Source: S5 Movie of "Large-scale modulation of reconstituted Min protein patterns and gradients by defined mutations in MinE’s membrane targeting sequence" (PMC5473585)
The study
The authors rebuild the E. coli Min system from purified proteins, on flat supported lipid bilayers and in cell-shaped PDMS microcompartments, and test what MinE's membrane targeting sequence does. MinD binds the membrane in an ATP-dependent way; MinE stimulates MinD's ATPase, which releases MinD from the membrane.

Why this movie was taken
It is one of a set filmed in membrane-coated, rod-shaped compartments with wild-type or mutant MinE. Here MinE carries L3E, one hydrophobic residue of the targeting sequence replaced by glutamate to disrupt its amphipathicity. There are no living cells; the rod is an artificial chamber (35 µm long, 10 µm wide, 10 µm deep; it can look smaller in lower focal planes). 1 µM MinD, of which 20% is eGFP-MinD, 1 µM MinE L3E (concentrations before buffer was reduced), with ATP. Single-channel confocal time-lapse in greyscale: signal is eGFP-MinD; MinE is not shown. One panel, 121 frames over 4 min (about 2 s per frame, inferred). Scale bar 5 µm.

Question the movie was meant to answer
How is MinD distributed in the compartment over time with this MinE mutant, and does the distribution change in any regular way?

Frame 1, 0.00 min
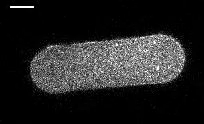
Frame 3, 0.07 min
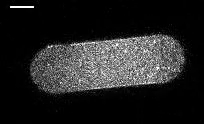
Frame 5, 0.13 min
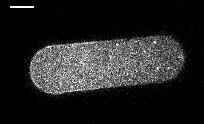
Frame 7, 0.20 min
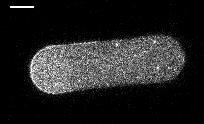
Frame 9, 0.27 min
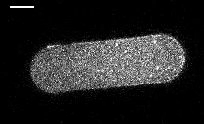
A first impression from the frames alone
The direction of MinD travel reverses through a gradual phase slip, and mid-rod completes one more cycle than A's cap. In the frames, the MinD-rich zone first advances from B to A (0.00 to 0.20 min). Mid-rod then leads (about 0.9 to 1.5 min), and from 1.53 to 1.70 min one zone crosses from A to B. The earlier notes time mid-rod at about 15.5 s per cycle and the caps at about 16.5 to 17 s during this stretch, so mid-rod drifts ahead until it joins the next A zone. A uniform oscillator would not do this. Inference: the membrane behaves like weakly coupled local oscillators linked by the dissolved pool, and weak MinE anchoring may loosen that coupling. A slow change in the chamber could also cause it. Mode switching is known with wild-type MinE, so it need not be specific to L3E.

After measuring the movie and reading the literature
Protein waves reverse after one skipped beat
In one rod-shaped artificial chamber, waves of the bacterial protein MinD first ran towards one end; then the middle, beating faster than both ends, gained one extra beat on that end, and the waves ran the other way for the rest of the film.

The event is real but was seen once, in 1 of 1 chamber of this kind. Its cause is untested: MinE is unlabelled, there is no wild-type travelling wave to compare, and neither coupling nor buffer level was measured.

Averaged across the rod, MinD crests first pass from B to A, then leave mid-rod towards both ends, and finally pass from A to B. The end-to-end lag goes from +0.74 cycle to about -0.5. Before the change three regions beat at different rates: mid-rod 15.3 s, A 16.3 s and B 17.9 s. Afterwards all are close to 16.8 s. Mid-rod starts half a cycle ahead of A, gains another half, and meets A's next crest: eight crests against seven. On the B side the lag reverses smoothly and no crest is lost. The loss lies about a third of the way from A, near 1.27 min, where the oscillation amplitude almost vanishes. It appears in 7 of 7 pixel subsets, in 16 of 16 analysis settings and in 0 of 300 simulated steady waves.

The interpretation is partly supported. Regions did run at different rates for over a minute, as local oscillators would. Against lasting weak coupling, the rates converge and no second slip follows in seven cycles. Against my own reading of one transition to a settled state, locking is only approximate: mid-rod gains 0.18 cycle on A, later loses 0.05, and still creeps ahead of the zone to its right. The film is too short to exclude another slip. I still favour a transition between coexisting wave states, at about 55%.

The main rival is slow change of the open chamber. Rim brightness and edge sharpness fell throughout, and slowing in such chambers has been ascribed to evaporation. There is no step at the slip, but a gradual push is not excluded.

None of four other movies shows the event, though all show other modes, and neither of two printed travelling-wave kymographs for other mutants reverses.

The source paper plots it: the Fig 3 kymograph shows the reversal and lost crest under a one-way arrow, and the text says modes occasionally alternated. I found no description of a reversal or slip. Phase waves and phase defects are known for wild-type Min membranes, and wave modes switch spontaneously in droplets. What is left as new is the measurement. Many chambers filmed for longer, with labelled MinE and controlled buffer level, would decide the cause.

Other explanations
1. Slow change of the chamber (evaporation, buffer level, membrane) drives the switch: about 27%. FOR: rim/core ratio and edge sharpness decline throughout; open chambers of this type slow over time, ascribed to evaporation. AGAINST: no step at indices 33-41, and the decline continues while direction stays the same. It could still push the system past a threshold. Not excluded.
2. Lasting weakly coupled oscillators with different natural rates, loosened by L3E: about 12%. FOR: different early rates; residual drift later. AGAINST: rates converge to within about 0.1 s; no second slip; drift between mid-rod and A changes sign. The L3E part is untested.
3. Moving wave source (Doppler): a redescription of the same kinematics. Short period on the approached side and long at B fits qualitatively, but a source shift alone conserves crests; the lost crest needs a defect.
4. Rotation seen side-on: under 4% in the image plane. Upper and lower halves give the same phases and 2D fronts run nearly straight across, unlike S3 and S4 and S2 Fig. Depth is not imaged.
5. Noise, focus, drift or filter artefact: about 2%. AGAINST: 7 of 7 subsets, 16 of 16 settings, 0 of 300 simulations, and visible in raw and printed kymographs.

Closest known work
Nearest: PMC5473585 (source, opened), which plots this very event and reports alternation between modes. Left as new: only the measured local periods, the lost crest and its place, and naming the change as a reversal by phase slip.
- PMC8175580 (Brauns 2021, opened in passages): wild-type Min membranes as laterally coupled oscillators, phase waves and phase defects. Same kind of physics; differs in being wide 2D chambers, not one rod with one reversal.
- PMC9177070 (2022, opened in passages): spontaneous standing-to-travelling transitions and hysteresis in droplets; no direction reversal by a lost crest in passages read.
- PMC6667215 (2019, opened in passages): pulsing, then pole-to-pole, then travelling wave, also in simulation. Same: a transient settling into a travelling wave.
- PMC4215534 (Zieske and Schwille 2014, opened in passages): same chamber type, wild type; switching between single and double oscillations; slowing ascribed to evaporation.
- PMC4923923 (Wu 2016, opened in passages): multistability in living cells; gradual axis shift over about 10 cycles.
- PMC5217063 (Caspi and Dekker 2016, opened in passages): rotations and travelling waves with wild type in closed chambers.
- PMC9883515 (2023, abstract only): direction set by bulk flow, with both directions stable in between.

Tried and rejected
- In-plane rotation: rejected by matching half-width phases.
- Noise or filter artefact: rejected by 7 subsets, 16 settings and 300 simulations. A first simulation in a check was faulty (its noise grew without limit) and is discarded; the bootstrap in that call is independent of it.
- Exact locking after the slip: my own earlier reading, rejected by; locking is approximate.
- Singularities at the first and last frames: filter edge effects, ignored; the bin 11 one at the end is therefore undecided.
- Paired singularities in S4 (bin 15) vanish in each half-width, so they come from averaging across a rotating wave; those in S2 and S6 lie in non-sinusoidal pole-to-pole patterns and are not comparable.
- Focus or drift step at the slip: none seen; the change is gradual.

